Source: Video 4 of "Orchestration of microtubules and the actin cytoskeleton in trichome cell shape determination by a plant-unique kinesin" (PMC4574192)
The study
The authors use live imaging, mutants and purified proteins to ask what KCBP, a plant kinesin (microtubule motor protein) with a MyTH4-FERM region, does in shaping Arabidopsis thaliana leaf trichomes. These are single hair-like cells with a stalk and branches. Plants lacking KCBP have abnormal trichomes.

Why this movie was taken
It follows KCBP in a living, developing trichome. KCBP carries a GFP tag (green) and is expressed from its own regulatory sequences; the methods say the construct was put into the kcbp-1 mutant, while the related figure calls the trichomes wild-type. That figure cites this video for stage 3/4 trichomes. Young first or second true leaves of 10-day-old seedlings were imaged by spinning-disc confocal microscopy. One panel, one channel, labelled GFP-KCBP; microtubules and actin are not labelled. There are 8 frames, 3 s apart (about 21 s in all), with no printed clock. Whether each frame is one plane or a projection is not stated. Scale bar 5 µm.

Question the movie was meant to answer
Where is GFP-KCBP in a developing trichome, and how does its signal behave over time?

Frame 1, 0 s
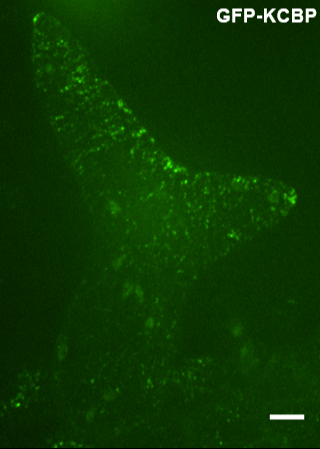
A young leaf trichome, a single epidermal cell, is building its branched shape, and GFP-KCBP shows where this motor sits as it does so. Such a cell grows by turgor stretching a wall whose give varies from place to place. In plants generally, cortical microtubules guide cellulose deposition and so set the direction of expansion, while actin directs delivery of new membrane and wall material. KCBP is known from other work as a minus-end-directed, calmodulin-regulated kinesin. Its MyTH4-FERM region, a module that in some myosins binds microtubules or cargo, makes it a candidate for linking the two networks.

The cell has already formed a stalk and two visible branches with blunt-to-tapering ends, fitting the stage 3/4 assignment. KCBP is not uniform: it sits in discrete puncta, many near the cell surface, denser in the branches than in the stalk. It is concentrated at both tips and along the crook where the branches meet. In the longer branch some puncta line up in rows across the axis, probably along transverse cortical microtubules, although these are unlabelled. The hazier bodies about 2 µm wide are probably plastids, perhaps autofluorescent, rather than KCBP assemblies. The next 21 s will test whether these puncta move, turn over or stay anchored.

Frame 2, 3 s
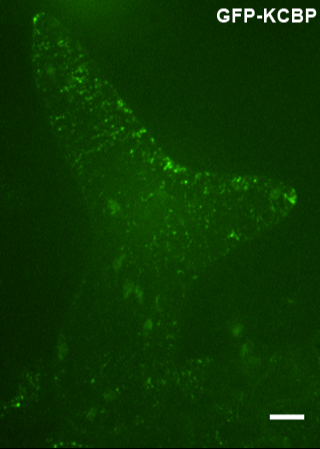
KCBP holds its overall pattern for these 3 s while a minority of its smaller assemblies rearrange, suggesting a mix of stable and short-lived binding at the cell cortex. The large clusters along the crook, on the inner flank of the longer branch and at both tips stay in place, so they are probably anchored rather than carried in the streaming cytoplasm. The anchor may differ by site: in GFP-tubulin trichomes the extreme branch apex lacks microtubule signal (PMC5074588), so KCBP at the tips could be held by actin or membrane instead. The rows across the longer branch keep their lines. Below the crook, a short curved line of KCBP already suggested by a row of beads at 0 s now reads as continuous, perhaps KCBP on one filament.

Most puncta dim by about 15%, in the neighbouring epidermal cells too, so bleaching is likelier than release by this cell. Binding and release or short steps could explain the local changes; a slow motor might move only a few tenths of a micrometre in 3 s, so walking is not excluded. The hazy bodies near both tips shift about 0.3–0.5 µm, away from the tip in the longer branch, while nearby clusters stay put, supporting their identity as separate organelles.

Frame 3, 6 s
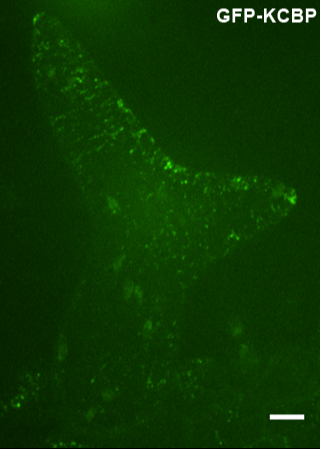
KCBP keeps two behaviours: lasting clusters at the cell margin, and a more changeable population on the branch surface. The clusters at the crook, along the inner flank of the longer branch and at both tips hold position through a third frame, which strengthens the case for cortical anchoring.

Across the longer branch, KCBP still lies as a mixture of beads and short streaks on the same transverse lines, and a few neighbouring beads now read as one streak. The lines outlast individual beads, as expected if KCBP binds, releases or shifts along stable cortical microtubules, which are unlabelled here. Nothing moves steadily in one direction, so the frames do not show processive walking.

The curved line below the crook loses its hooked end, which fades more than most puncta, while the end nearer the crook keeps its place. KCBP may have left part of one filament, or that part may have gone. The hazy body behind the shorter branch's tip moves again toward the tip, past stationary KCBP clusters. KCBP puncta overall are about a third dimmer than at the start, which is probably mostly bleaching.

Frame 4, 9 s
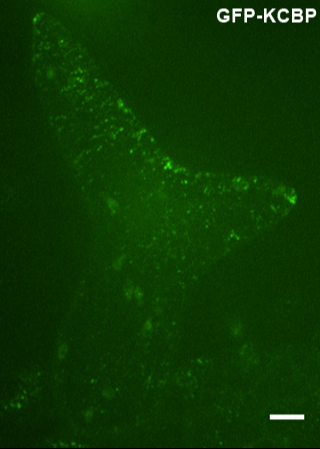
KCBP's margin clusters keep not only their place but their internal layout, which suggests a fixed scaffold beneath them. The group of spots at the crook and a three-armed cluster on the lower flank of the shorter branch, about 2 µm across, look almost the same as 3 s ago. Motors walking independently should have blurred these patterns unless they moved very slowly. Individual molecules could still exchange at fixed sites, which would need photobleaching to test.

The surface population changes only in part. In the longer branch, KCBP remains a mix of beads and short streaks on the same transverse lines. Of about 300 distinct puncta in view, roughly a dozen appear and a dozen vanish since 6 s, without a common direction. That fits local binding and release better than bulk streaming. Probably the crook and flank sites retain KCBP more strongly than the broad cell surface does. The hazy body behind the shorter branch's tip has now travelled about 1.5 µm toward the tip since 0 s, so an organelle passes through cytoplasm whose cortical KCBP stays put.

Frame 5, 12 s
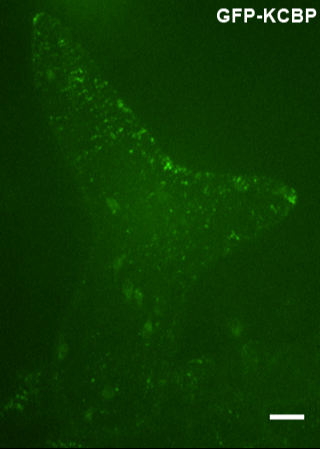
KCBP's local binding appears to extend beyond the margin: several isolated puncta inside the junction and shorter branch also hold their places, within about 0.1 µm. Purified KCBP motor constructs are reported to move at about 0.13 µm/s, or at about 0.05 µm/s in a stop-and-go manner (PMC3689661), so steady walking should have shifted these spots about 0.15–0.4 µm in 3 s. They are therefore probably held, stalled or repeatedly rebound at fixed sites, although one 3 s step cannot exclude the slowest walking. This tempers my earlier contrast, in which the broad surface seemed more changeable.

Around these sites, turnover is local. In the shorter branch, one of two adjacent short streaks has largely faded while its partner persists, and in the junction a faint spot has brightened in place, which bleaching cannot explain. The crook group and three-armed cluster keep their layouts. In the longer branch, several transverse beads near the outer flank have dimmed without an obvious shift. KCBP puncta have faded to about half their starting contrast in this cell and in its neighbour, while the probable plastids have hardly faded, so GFP bleaching is a likelier cause than release or defocus.

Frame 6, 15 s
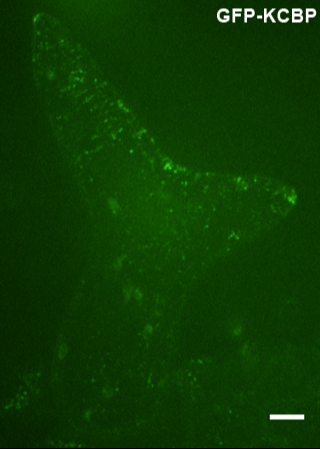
KCBP keeps the same transverse rows in the longer branch, still as a mixture of beads and short streaks with no clear overall change since 12 s. Rows that stay on the same lines while a minority of beads come and go support long-lived tracks, probably cortical microtubules, with KCBP redistributing along them by binding, release or short movements.

The anchored population persists: the crook group, the three-armed cluster and several isolated junction puncta hold their places and spacing over another 3 s, while many faint neighbours dim. Steady walking at 0.05–0.13 µm/s would have carried those puncta about 0.3–0.8 µm since 9 s, so retention or repeated rebinding fits better.

Just behind the shorter branch's tip, KCBP and faint haze outline a partial loop about 3 µm across. Its parts are not all new: the inner streak was present by 3 s and signal at its lower corner by 0 s, and the loop encloses the area beside which the hazy body moved toward the tip. It could follow the curved cortex of the tip or the edge of an internal compartment such as vacuole; new assembly is not needed to explain it.

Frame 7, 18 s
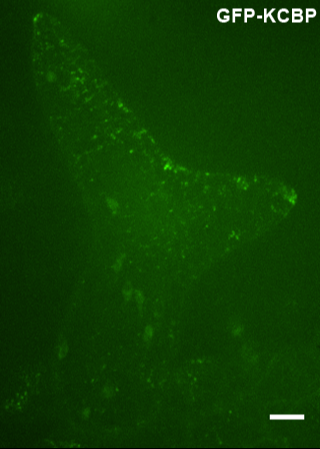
KCBP's retention at fixed cortical sites continues while some organelles beneath keep moving. The crook group, the paired spots on the shorter branch's upper flank and the three-armed cluster keep their places and layouts, as do several isolated junction puncta. Steady walking at 0.05–0.13 µm/s would have carried those puncta about 0.5–1.2 µm since 9 s. Meanwhile two hazy bodies in the stalk, probably plastids, shift roughly 0.25 and 0.5 µm toward its base, and the one in the longer branch also edges away from its tip. Other hazy bodies in the stalk hardly move, so this looks like transport of individual organelles rather than bulk flow. The KCBP clusters do not follow it.

The partial loop behind the shorter branch's tip persists, with its inner streak and lower corner still in place. It is therefore probably a real structure rather than a chance alignment, though its identity remains open.

In the longer branch, KCBP stays on the same transverse rows and several beads dim further. This dimming is shared across the cell and needs no release or change of focus; bleaching is the simplest explanation.

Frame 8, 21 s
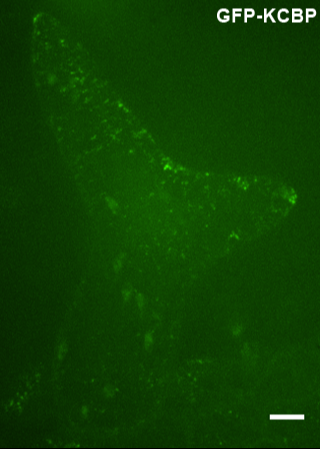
KCBP ends the movie still held at preferred cortical sites, with some local remodelling inside them. The crook group, the upper-flank spots and both tip groups remain, and several junction puncta stay within about 0.1 µm of their 9 s positions. The three-armed cluster also stays put, but one arm fades and its neighbouring spots join into a chevron. My earlier emphasis on its fixed layout was therefore too strong: the site lasts, while KCBP within it can probably rebind or shift.

One probable plastid in the stalk moves about 1 µm toward the base, again uncoupled from the anchored clusters. The longer branch keeps its transverse rows of beads and short streaks. The loop near the shorter tip is dim but its outline is more complete, with its inner wall now traceable.

Over 21 s, typical KCBP puncta lose about 60% of their contrast, while the probable plastids lose a quarter or less. Puncta in neighbouring cells fade similarly, so most of this is probably GFP bleaching rather than loss of KCBP. KCBP is enriched at the crook and tips without visible sustained transport or growth. This localization fits a cytoskeletal organizing role, but actin and microtubule attachment are not tested here.

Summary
A leaf trichome shapes its branches by turgor stretching a wall whose yielding is set, in plants generally, by microtubule-guided cellulose and actin-directed delivery. In this cell, KCBP occupies discrete, mostly cortical sites, densest at the branch tips, the crook and the inner flank of the longer branch, and sparser in the stalk (0 s). The main sites last all 21 s, while a minority of puncta within and between them appear, fade or change shape at each step. Across the longer branch KCBP forms transverse rows that persist throughout as a mixture of beads and short streaks, probably along lasting microtubules. Several junction puncta stay within about 0.1 µm from 9 s onward, and the three-armed cluster keeps its place but changes shape by 21 s. A few probable plastids move in different directions, tipward in the shorter branch and away from the tip in the longer branch and stalk, while KCBP clusters stay put. KCBP puncta lose about 60% of their contrast over 21 s, in neighbouring cells too, whereas the plastid-like bodies fade little. The dimming is therefore probably mostly GFP bleaching, not release. The diffuse haze also rises outside the cell, so it is not evidence of KCBP entering the cytosol. The cell does not visibly grow.

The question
The movie answers this partly. It shows clearly where KCBP is: in puncta and short streaks, mostly near the surface, enriched at the tips, crook and inner flank and arranged in transverse rows in the longer branch (0 to 21 s). It also shows that the main sites persist (0 to 21 s), with about four in five bright puncta sites still carrying signal at the end, while a few smaller assemblies appear, fade or change shape within 3 s. I saw no sustained directional transport. The junction puncta (9 to 21 s) argue against steady walking at the 0.05–0.13 µm/s reported for purified KCBP motor constructs (PMC3689661), at least for those spots; a faint or briefly moving motor could be missed. Single-channel imaging at 3 s intervals cannot separate binding from short steps, show what KCBP binds, or show what it does for shape.

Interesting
1. KCBP is bright at the extreme branch tips, where microtubules may be absent. The companion microtubule movie of stage 3/4 wild-type trichomes shows transverse rings with a bare apex, as does GFP-tubulin in other work (PMC5074588). Tip KCBP may therefore be held by cortical actin or membrane, and the rows behind it by microtubules. The tip enrichment is clear; the split in anchors is a guess. Depolymerizing actin or microtubules separately while watching both sites would test it.

2. KCBP's transverse rows outlast individual beads, suggesting exchange on stable tracks. I am confident of the persistent rows, less so of exchange, because bleaching hides slow loss; the few puncta that brighten in place are better evidence. Photobleaching recovery and fast two-colour imaging with a microtubule marker would test it.

3. One stalk body, probably a plastid, moves about 2.4 µm toward the base over 21 s, mostly after 15 s, while another moves about 1.5 µm toward the shorter branch's tip by 9 s and KCBP clusters stay still. KCBP may be held in cortex mechanically separate from organelle traffic. The movements are clear; the identity is a guess, supported by the bodies fading much less than GFP-KCBP. A plastid marker and actin inhibition, with cluster tracking, would test it.

